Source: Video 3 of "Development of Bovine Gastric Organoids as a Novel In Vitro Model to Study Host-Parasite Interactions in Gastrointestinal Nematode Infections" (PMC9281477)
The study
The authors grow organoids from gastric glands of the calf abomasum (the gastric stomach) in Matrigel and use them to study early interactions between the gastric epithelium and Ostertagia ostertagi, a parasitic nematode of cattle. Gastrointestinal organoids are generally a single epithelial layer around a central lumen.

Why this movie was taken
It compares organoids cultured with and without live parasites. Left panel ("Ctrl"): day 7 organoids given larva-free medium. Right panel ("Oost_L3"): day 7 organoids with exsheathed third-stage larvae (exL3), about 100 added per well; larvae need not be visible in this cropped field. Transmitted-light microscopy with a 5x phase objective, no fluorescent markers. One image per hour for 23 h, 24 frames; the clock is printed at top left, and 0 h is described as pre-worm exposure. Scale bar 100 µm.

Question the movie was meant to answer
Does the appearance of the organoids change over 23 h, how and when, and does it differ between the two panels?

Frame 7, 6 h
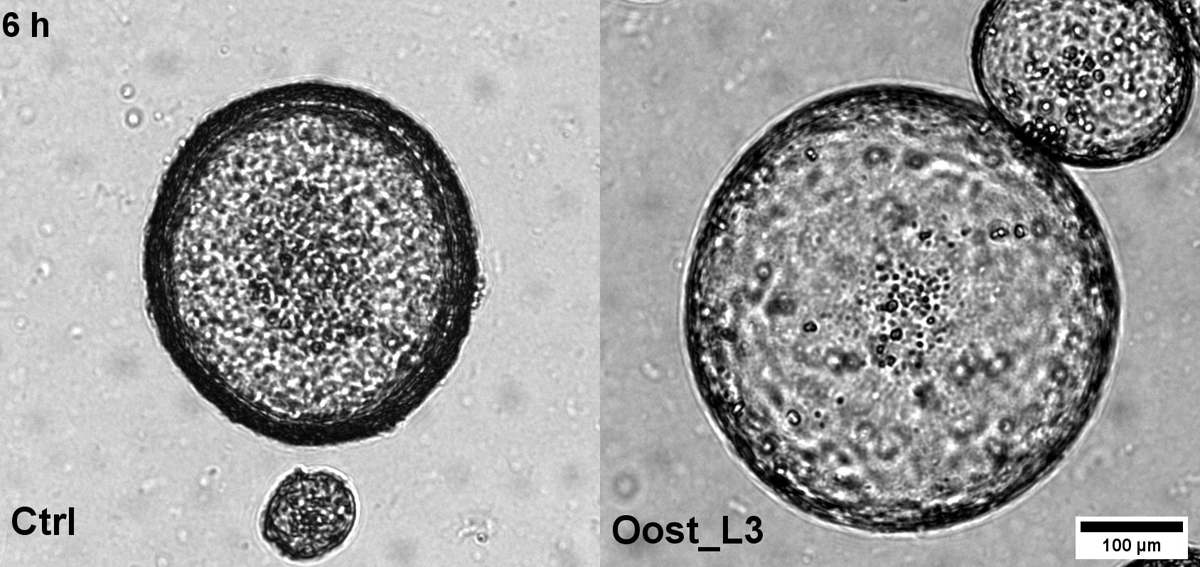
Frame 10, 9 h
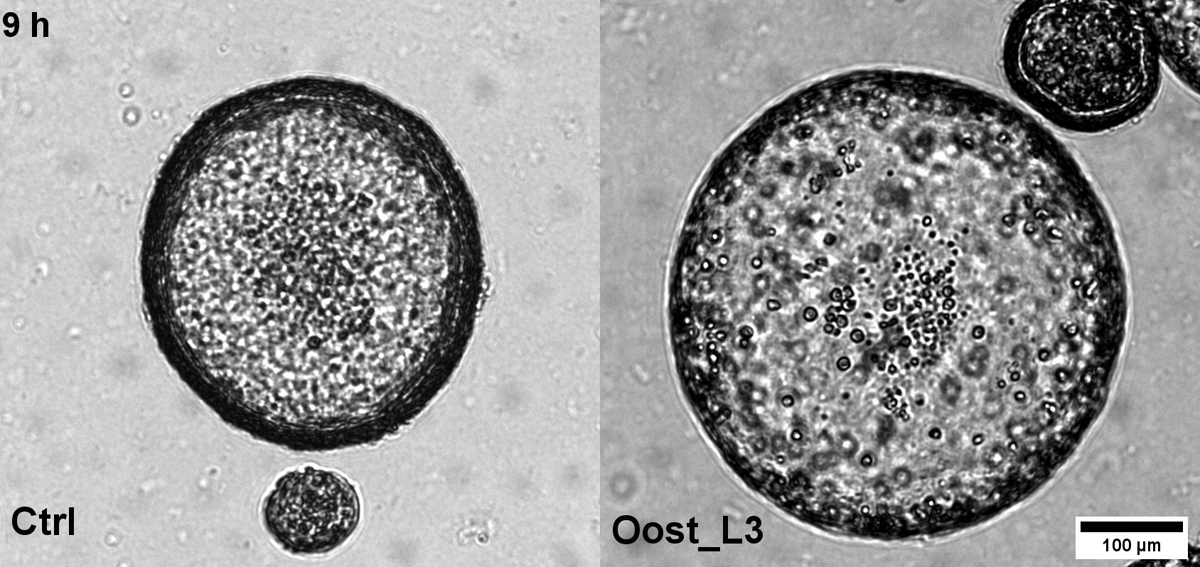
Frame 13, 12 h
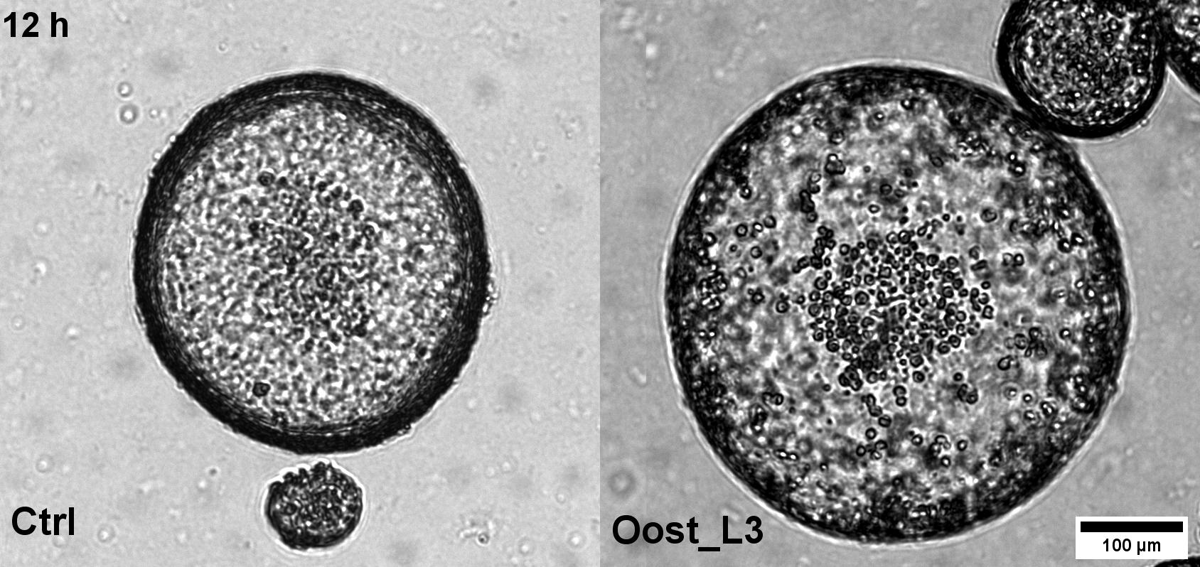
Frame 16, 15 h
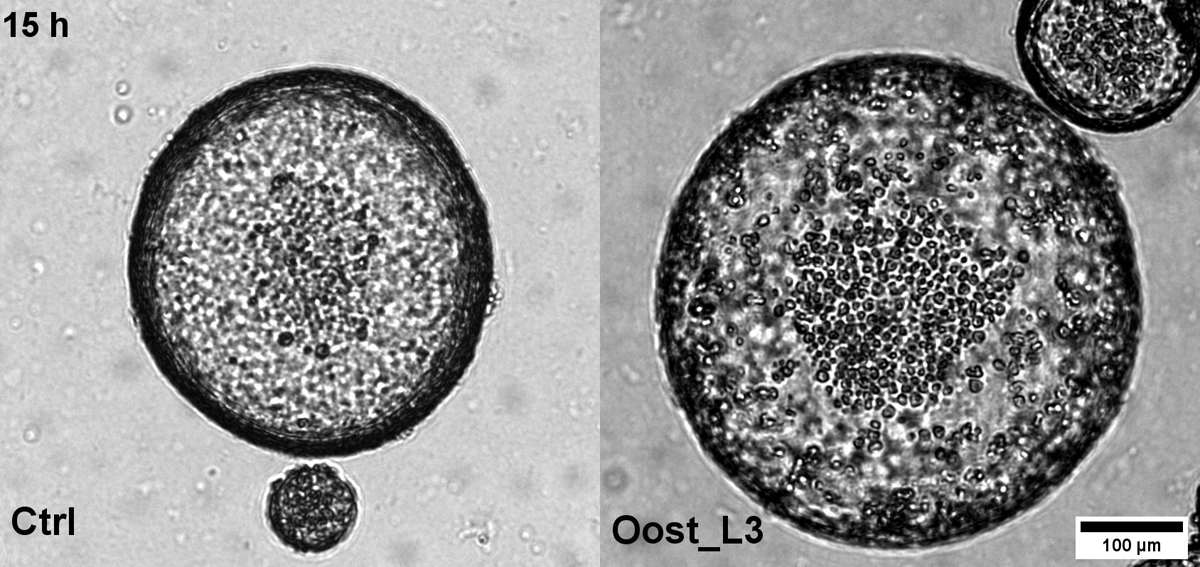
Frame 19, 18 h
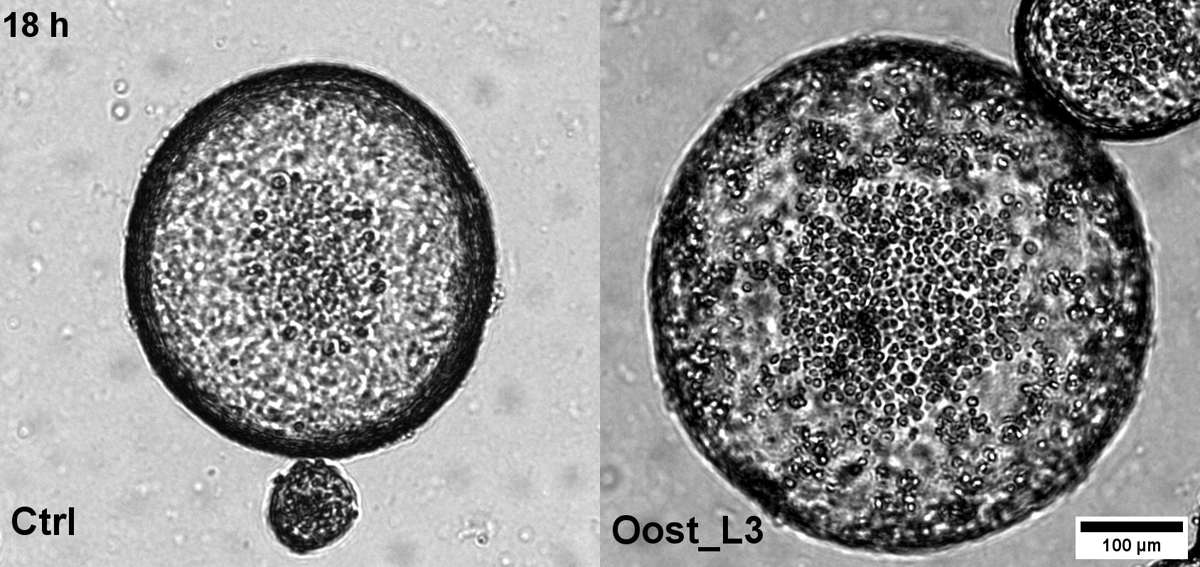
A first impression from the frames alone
The central bodies are packed too densely to be stretched floor epithelium; they may amount to a large share of the original cells. Seen: by 23 h closely packed bodies about 10 µm wide cover a central patch about 300 µm across, while wall area has risen roughly fourfold. Inference: floor cells in place should have spread apart, about twofold in spacing, yet the bodies stay side by side. A single packed layer would hold several hundred bodies. If original cells each covered about 100 µm² (an assumption), a 250 µm sphere began with about 2,000, so perhaps a third could be lost while the lumen stayed closed. That would be a striking sealing capacity, requiring very flat survivors or division. It also makes it worth asking whether all bodies are whole cells rather than fragments, blebs or mucus granules.

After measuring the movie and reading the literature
Loose bodies pile up inside worm-exposed stomach organoids
In one measured calf-stomach organoid cultured with parasite larvae, several hundred small round bodies collect into a growing pile inside the cavity after most of the swelling is over; they are probably shed cells and fragments, but the movie cannot say what share of the lining was lost.

Untested first: no cell-death stain, nuclear count of the pile, z-stack or barrier test is available, so what the bodies are, what share of the lining they represent, whether larvae caused them and how the lumen stays closed are inference.

What is seen: the exposed organoid inflates from 256 µm at 0 h to 428 µm at 6 h and 507 µm at 23 h, a 3.9-fold gain in area. At 3-5 h its interior is fairly clear apart from a small central patch of fine dots. From about 6 h rounded bodies appear at several depths. At 9-11 h ring-shaped bodies and clusters sit beside the old patch and become continuous with it. The patch widens from 53 µm at 8 h to 315 µm at 23 h while the organoid widens 14%. This was measured in 1 organoid; its exposed neighbour also fills, by eye, and the 1 large control grows modestly without a growing pile.

The first reader's observation stands, with a correction: the bodies are mixed, with a median outline of 6.6 µm and 10 of 34 above 8 µm at 23 h.

That these are not stretched floor cells is well supported by arrival, merging and patch growth. Spacing does not support it: my detector gives the same spacing on plain wall texture. The best reading is shed cells and fragments settling in the lumen. Video 2 shows similar bodies gathering in 2 organoids, without an untreated partner. Video 4 goes partly against generality: its exL3 organoid gives only a hint, and its ES organoid swells without a packed pile by 10 h, though age and optics differ.

The 'third of the original cells' is neither shown nor excluded. One layer holds roughly 450-550 bodies (inference). From the dense nuclei of Fig 9C control (eye count), that would be about 6-20% of starting cells if all were whole. Against a small loss, nuclear density in Fig 9C falls about 4.8-fold, more than the area gain, though in unmatched organoids. Uninterrupted sealing fails as a general statement: 1 of 2 exposed organoids collapses between 7 and 8 h and re-expands.

The paper describes baseline shedding and swelling; Figs 9A and 9C show the filled interior and bright nuclear dots without comment. Dead cells in organoid lumens and gap sealing are already known elsewhere (abstracts only). This is a new case of a known process.

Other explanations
1. Attached floor cells in focus (about 7%). For: central, in focus; focus drift not excluded by measurement. Against: separate bodies arrive and merge; 6-fold wider patch with 14% organoid growth.
2. Mostly anucleate fragments, blebs or mucus granules (about 22%). For: median outline 6.6 µm and only 10 of 34 above 8 µm at 23 h. Against: ring-shaped bodies about 10 µm or more and condensed-looking nuclei in Fig 9C.
3. Old debris revealed by wall thinning (about 10% as main cause, likely a minor contributor). For: small patch present at 0 h; unexposed organoids shed into the lumen; control centre is dark at 0 h. Against: the interior is clear at 3-5 h when the wall is already thin, and fills only later.
4. Large loss with a continuously sealed lumen (about 12%; not exclusive of the best explanation). For: the main organoid stays inflated; Fig 9C nuclear density falls more than area rises. Against: 1 of 2 exposed organoids in the field abruptly shrinks with a thicker wall between 7 and 8 h and then re-expands (by eye); the main one dips 449 to 437 µm at 9-10 h, close to fit error.

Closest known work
Opened: only the source paper, PMC9281477 (in passages). Same: the organoids, the swelling, baseline shedding into the lumen. Left over: the late growing pile after exposure.
Seen as search abstracts only, not opened: PMC9079111 (assay using propidium-iodide-stained extruded dead cells in mouse intestinal organoid lumens; same kind of content, other tissue, no parasite); PMC8597987 (H. polygyrus ES products induce spheroid growth of mouse intestinal organoids; no shedding mentioned in the abstract opening); PMC9027054, PMC5513916 and PMC4441880 (reviews: junction proteins redistribute and seal gaps as intestinal cells are shed).
No paper on O. ostertagi-associated shedding in organoids appeared in five searches; that is limited to the openly licensed literature and to title and abstract words.

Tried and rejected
Multi-scale blob detector after grey opening: missed most packed bodies on overlay. Second detector: usable by eye at 23 h but gives similar spacing and 4-5 detections per 1000 µm² on plain wall texture and in the control, so its spacing test is null. Density-map patch size before 8 h: falls to 14 µm at 7 h while dots are visible, so unused. Isolated-body sizing failed where the wall outline filled as one object (0-3, 10 and 11 h) or nothing was found (4 h). Background registration for drift was inconsistent late on. Sphere-cap focus artefact from swelling rejected for 8-23 h because the radius is nearly constant; focus drift itself was not measured.

